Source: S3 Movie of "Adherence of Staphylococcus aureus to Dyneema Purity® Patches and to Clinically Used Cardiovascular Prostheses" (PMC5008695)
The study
The authors compare how the bacterium S. aureus attaches to patch materials for heart valve and vascular prostheses, some made of yarns and some of membranes, using colony counts, outgrowth time and imaging under flow.

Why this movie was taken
It is one of three flow-cell movies, each of a different material. Here it is the Bard Impra ePTFE Cardiovascular Patch, a membrane-based material, as a strip glued at its ends in a flow cell at 37°C. LB medium with chloramphenicol flows at 250 µL/min; GFP-labelled S. aureus MW2 (a methicillin-resistant strain) was inoculated in the upstream bubble trap, giving a relatively constant inflow of cells. Single panel, middle of the strip, 10x objective. Bright field and GFP were both recorded; the frames appear to be a green-tinted overlay, so how much of the green is GFP is unsure. One image every 7 min; the printed clock runs from 0 to 5 h 50 min. Scale bar 250 µm.

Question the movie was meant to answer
Do bacteria attach to this material under flow and form microcolonies, and if so when and where?

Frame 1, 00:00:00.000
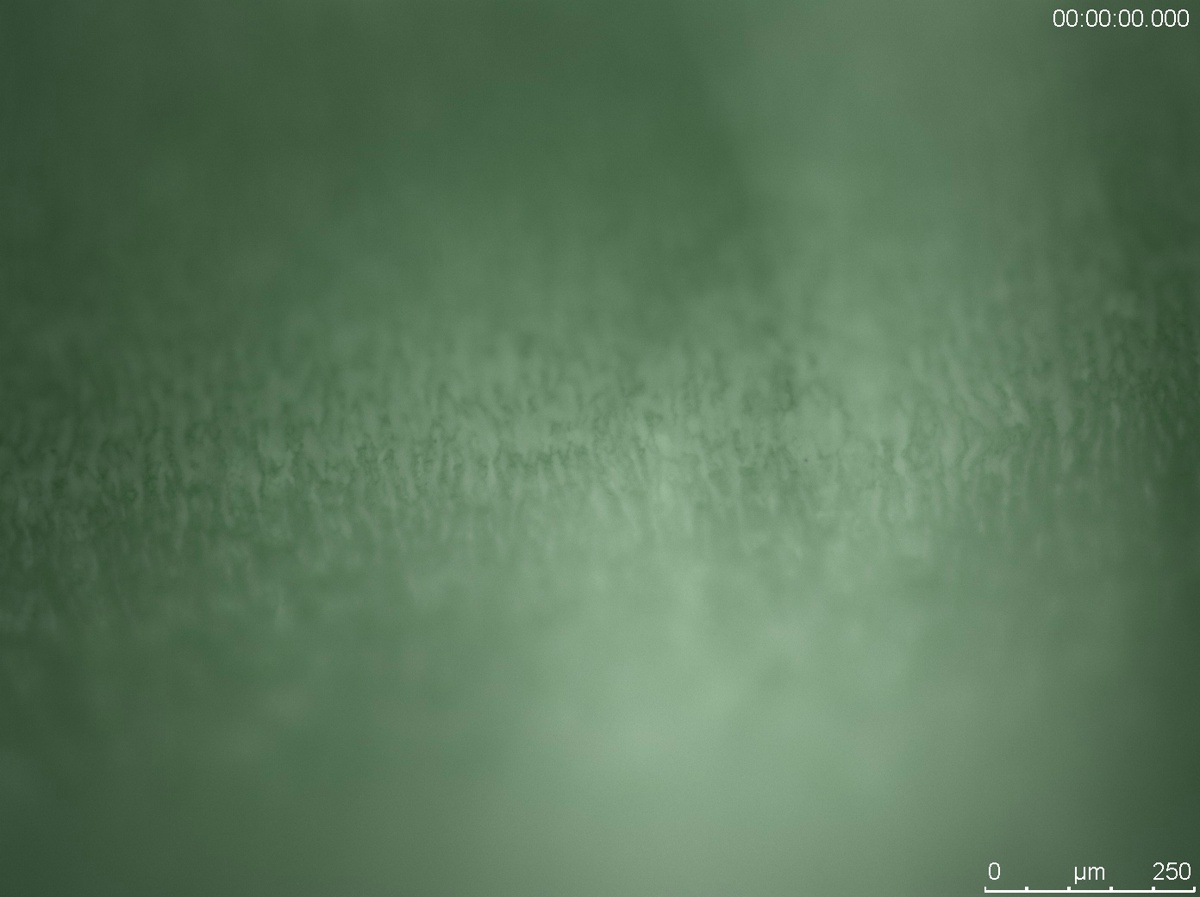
The system is a population of *S. aureus* MW2 meeting a bare synthetic surface under flow. The cocci are non-motile, so the medium must carry them to the patch, where each either sticks or is swept on. With no blood proteins added, the adhesins that bind fibrinogen or fibronectin have no host ligand here; first contact probably relies on hydrophobic and charge interactions of the cell wall, helped by surface proteins such as the autolysin Atl, as known from other plastics. Warm LB lets attached cells divide, in good conditions about every half hour, and daughters that stay together build a microcolony. Chloramphenicol presumably maintains the GFP plasmid, which would carry the resistance.

The ePTFE is itself porous, a mesh of solid nodes joined by fine fibrils. That mesh probably makes the short, roughly parallel ridges in the sharp band across the strip; the membrane curves or tilts out of focus on either side, so attachment there would be hard to judge.

At the start, no cell clusters stand out from this texture, and the diffuse glow cannot be assigned to GFP. Single cocci, about 1 µm wide, would be almost invisible at this scale, so a few early settlers cannot be excluded. The test is whether discrete, growing spots appear.

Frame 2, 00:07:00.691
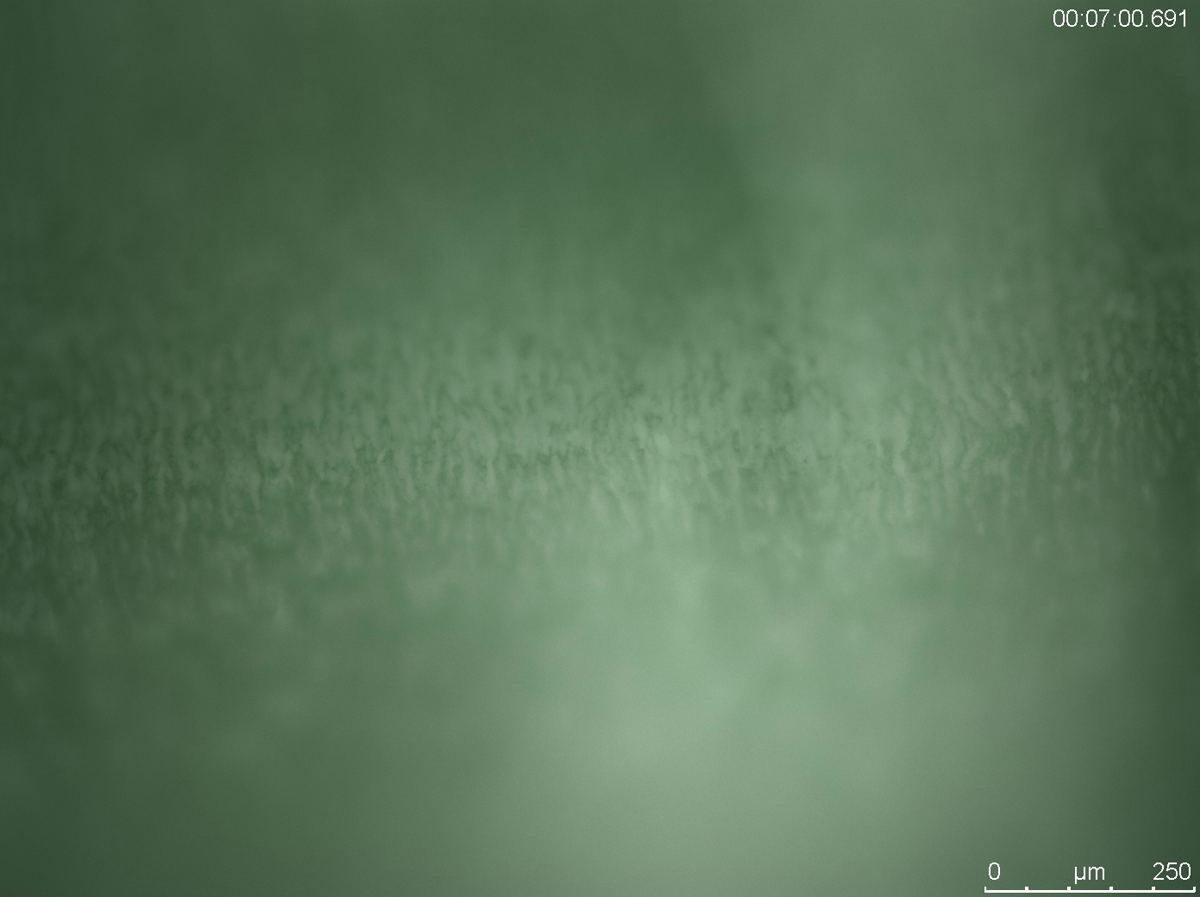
The bacteria have not yet built anything visible on the ePTFE: seven minutes in, the same ridges and pits of the membrane can be matched one to one, and no discrete spot has been added among them. This fits the biology, because the interval is only about a quarter of a good *S. aureus* division time, so any coccus that landed would still be a single cell or a dividing pair, too small to stand out at this magnification.

About 1.75 mL of medium has passed through the flow cell in this time, so cells released from the bubble trap could already be reaching the strip, but the frames cannot show whether any have stuck. The sharp zone of the membrane has moved slightly, with some ridges sharpening and others softening, probably because the strip flexed or the focus drifted; small brightness changes there should not be read as attachment.

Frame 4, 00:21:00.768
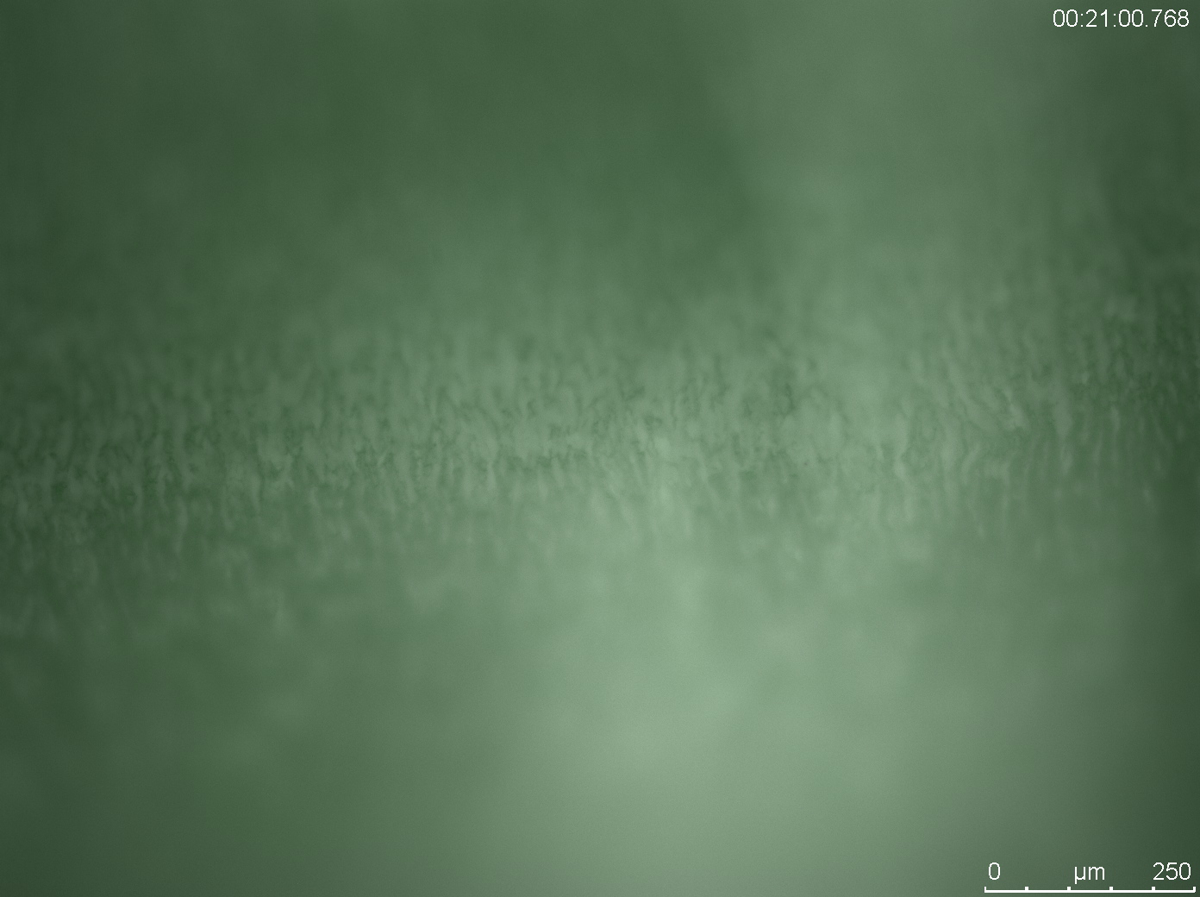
The bacteria still have no visible foothold on the ePTFE at 21 minutes. The membrane's ridges and pits persist in the same arrangement, and no discrete spot appears among them and stays. Some ridges soften or sharpen slightly, consistent with the focus and strip drift already noted.

This does not show that the surface resists *S. aureus*. A coccus that landed at the start would probably have divided once at most, and less if it was still adjusting to fresh medium. The membrane's ridges are themselves roughly 10 µm wide, so a flat microcolony would need nearly a hundred cells to match one in size. From a single founder that takes six or seven divisions, or some three hours at half an hour each. Bright GFP, or arriving cells that join the cluster, could reveal it sooner, while daughters washed away by the flow would delay it.

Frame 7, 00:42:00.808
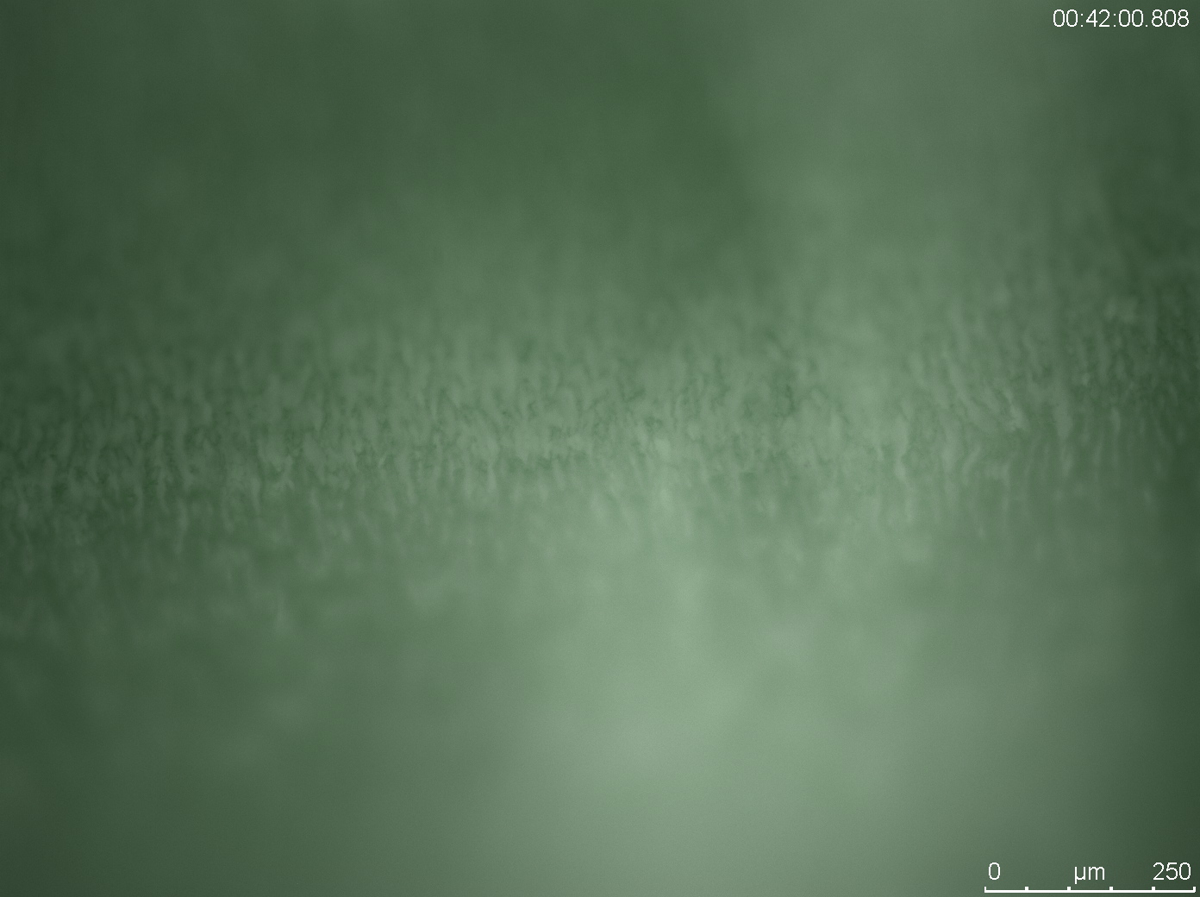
The bacteria still show no visible colonisation of the ePTFE at 42 minutes: the membrane's ridges and pits keep their arrangement, and no discrete spot appears among them and persists. The overall tint shifts slightly across the whole field, in-focus and blurred membrane alike. Cells settling and dividing should instead add local, growing signal, so this is more likely illumination or colour balance than a change in GFP.

The silence still fits the growth arithmetic. A founder that landed at the start would probably be only two to four cells by now. *S. aureus* divides in successive perpendicular planes, so those daughters would form a compact packet a few micrometres across, smaller than the membrane's own ridges. The frames therefore argue against large aggregates having lodged in the sharp band, but cannot separate a bare surface from one carrying scattered single cells.

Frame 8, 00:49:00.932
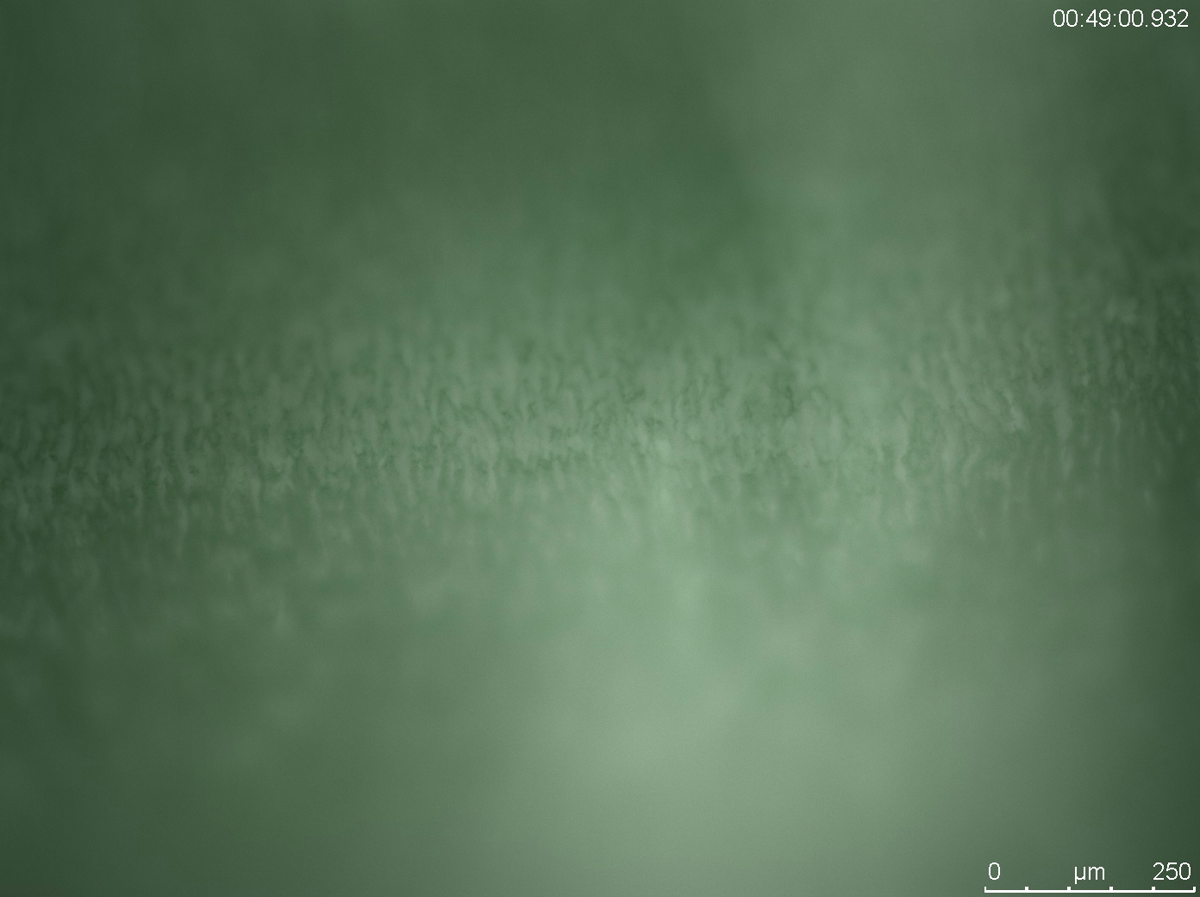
The bacteria still have no visible colony on the ePTFE at 49 minutes. The membrane's ridges and pits match those of seven minutes earlier, and no discrete spot has joined them. A slightly stronger tint spreads in broad, soft-edged patches across the middle of the strip, over sharp and blurred membrane alike. That is a poor match for attached cocci, which should make small points that stay put and grow. GFP-bearing cells drifting past out of focus could add a haze, but the shift is about as small as the earlier tint change, so it cannot be credited to bacteria.

Seven minutes is only a fraction of a division, so settled cells would have gained little mass. If cells keep arriving from the bubble trap, founders will probably differ in age, and colonies may become visible at staggered times rather than all at once.

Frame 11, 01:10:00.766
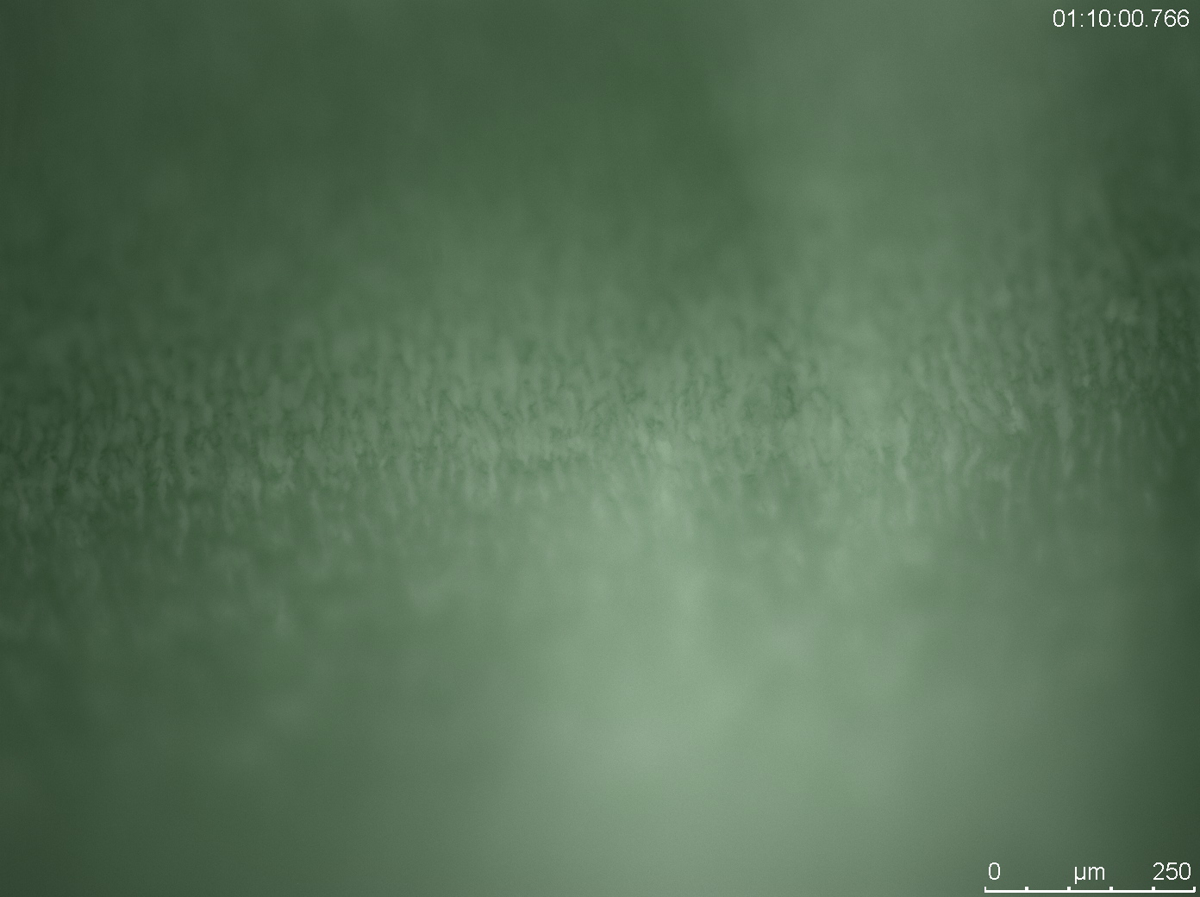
The bacteria still form no visible colony on the ePTFE at 70 minutes; the membrane's ridges and pits keep their pattern, with no discrete spot that appears and persists.

The broad tint patches noted at 49 minutes were still there seven minutes later, then receded, and have largely faded by now. That weakens any reading of them as settled cells: GFP is generally a stable protein, and attached, dividing cocci should hold or add signal at fixed sites. Cells drifting by or detaching could take signal away, but the soft edges and lack of points make a change in illumination or colour balance more likely.

About 17.5 mL of medium has now entered the flow cell, so the strip has probably had many chances to meet bacteria. Even so, the earliest founders would probably have completed only about two divisions, so sparse attachment could still go unseen.

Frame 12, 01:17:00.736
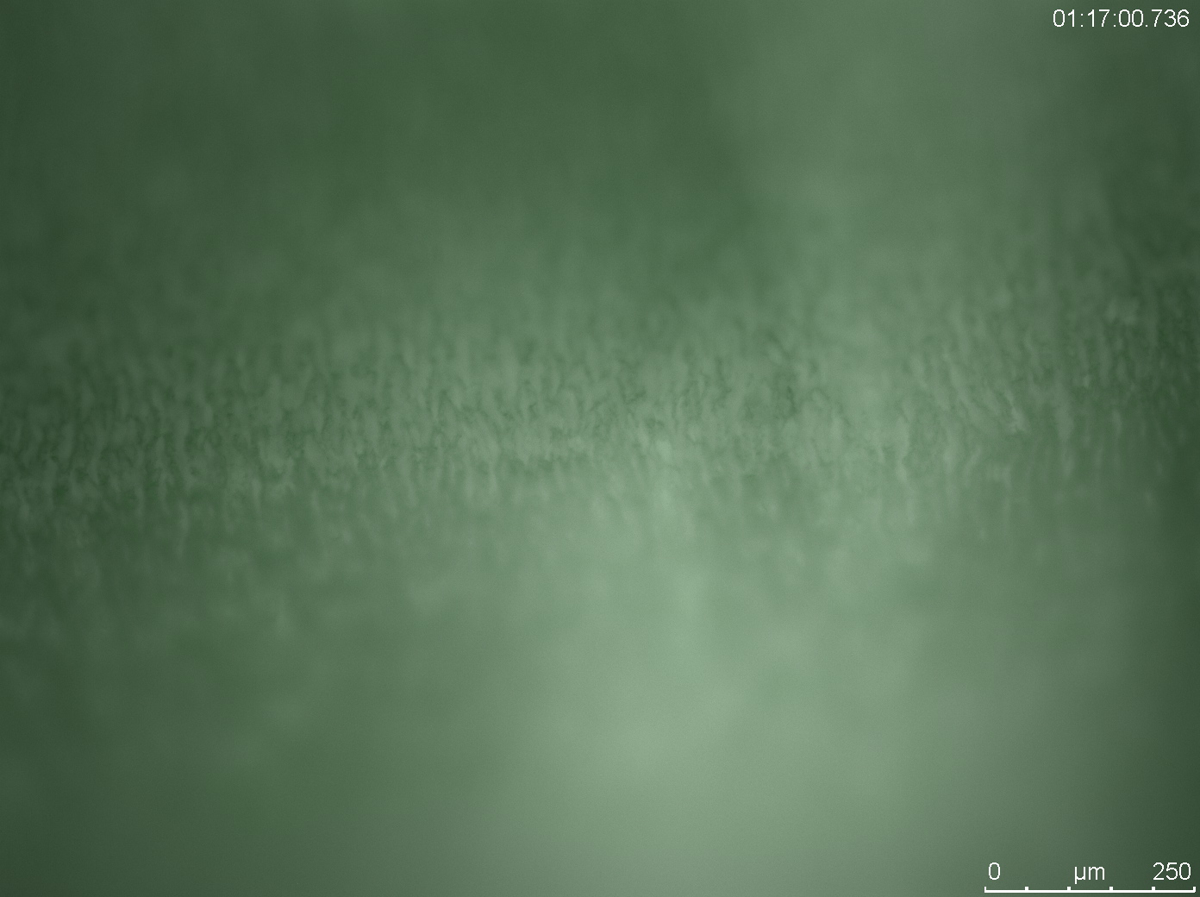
The bacteria still show no visible colony on the ePTFE at 77 minutes, and this absence is starting to carry weight. In the same paper's two yarn-patch movies, GFP clusters that stay in place, typically 5–7 µm across, can already be found by this time. A single early founder would have only about four to six cells by now, so those clusters probably began as clumps or as several cells landing together, and nothing comparable stands among the ridges here. GFP display settings may differ between the movies, so single cocci and small packets remain possible.

The soft tint has strengthened again after fading by 70 minutes, over sharp and blurred membrane alike. A signal that comes, goes and returns over the whole field does not behave like attached cocci, whose GFP should build up at fixed sites. Cocci lodged in pits between ridges might be partly sheltered from the flow, but also harder to see.

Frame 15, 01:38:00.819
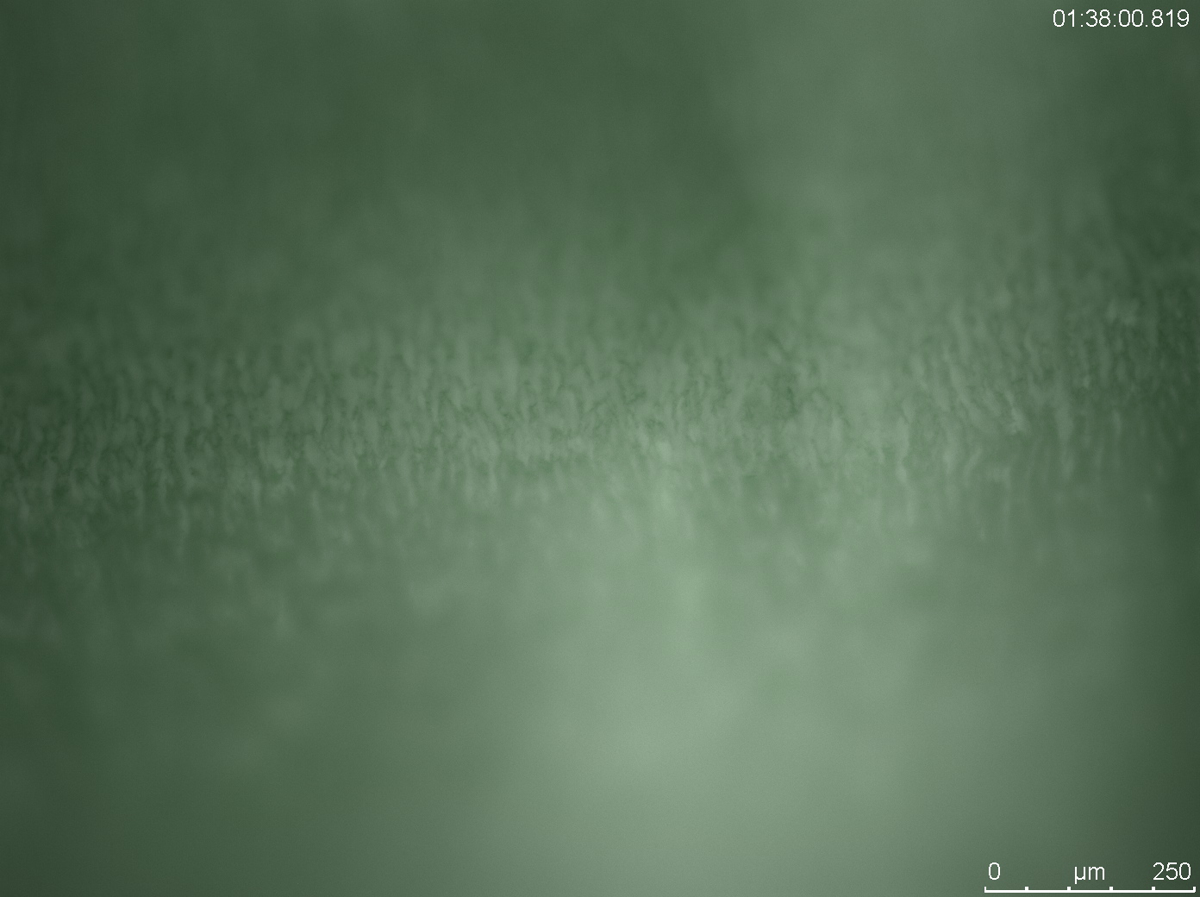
The first sign that bacteria may be reaching the strip comes at 91 minutes: a thin, faint line about 36 µm long, seen in the GFP signal alone and gone in the next frame, lies over blurred membrane. It is probably a GFP-bearing cell or clump carried along during the exposure, though at this brightness the reading is tentative.

No colony has formed on the ePTFE by 98 minutes; the ridges keep their pattern, and no new point appears and stays. The soft tint lasted until about 91 minutes, then weakened across sharp and blurred membrane alike, which again argues against accumulating attached cells.

The flow probably replaces the medium in the chamber faster than *S. aureus* can divide, so unattached cells would be washed out rather than multiply there. Only cocci that hold on through division, with daughters that also stay, can build a lasting population.

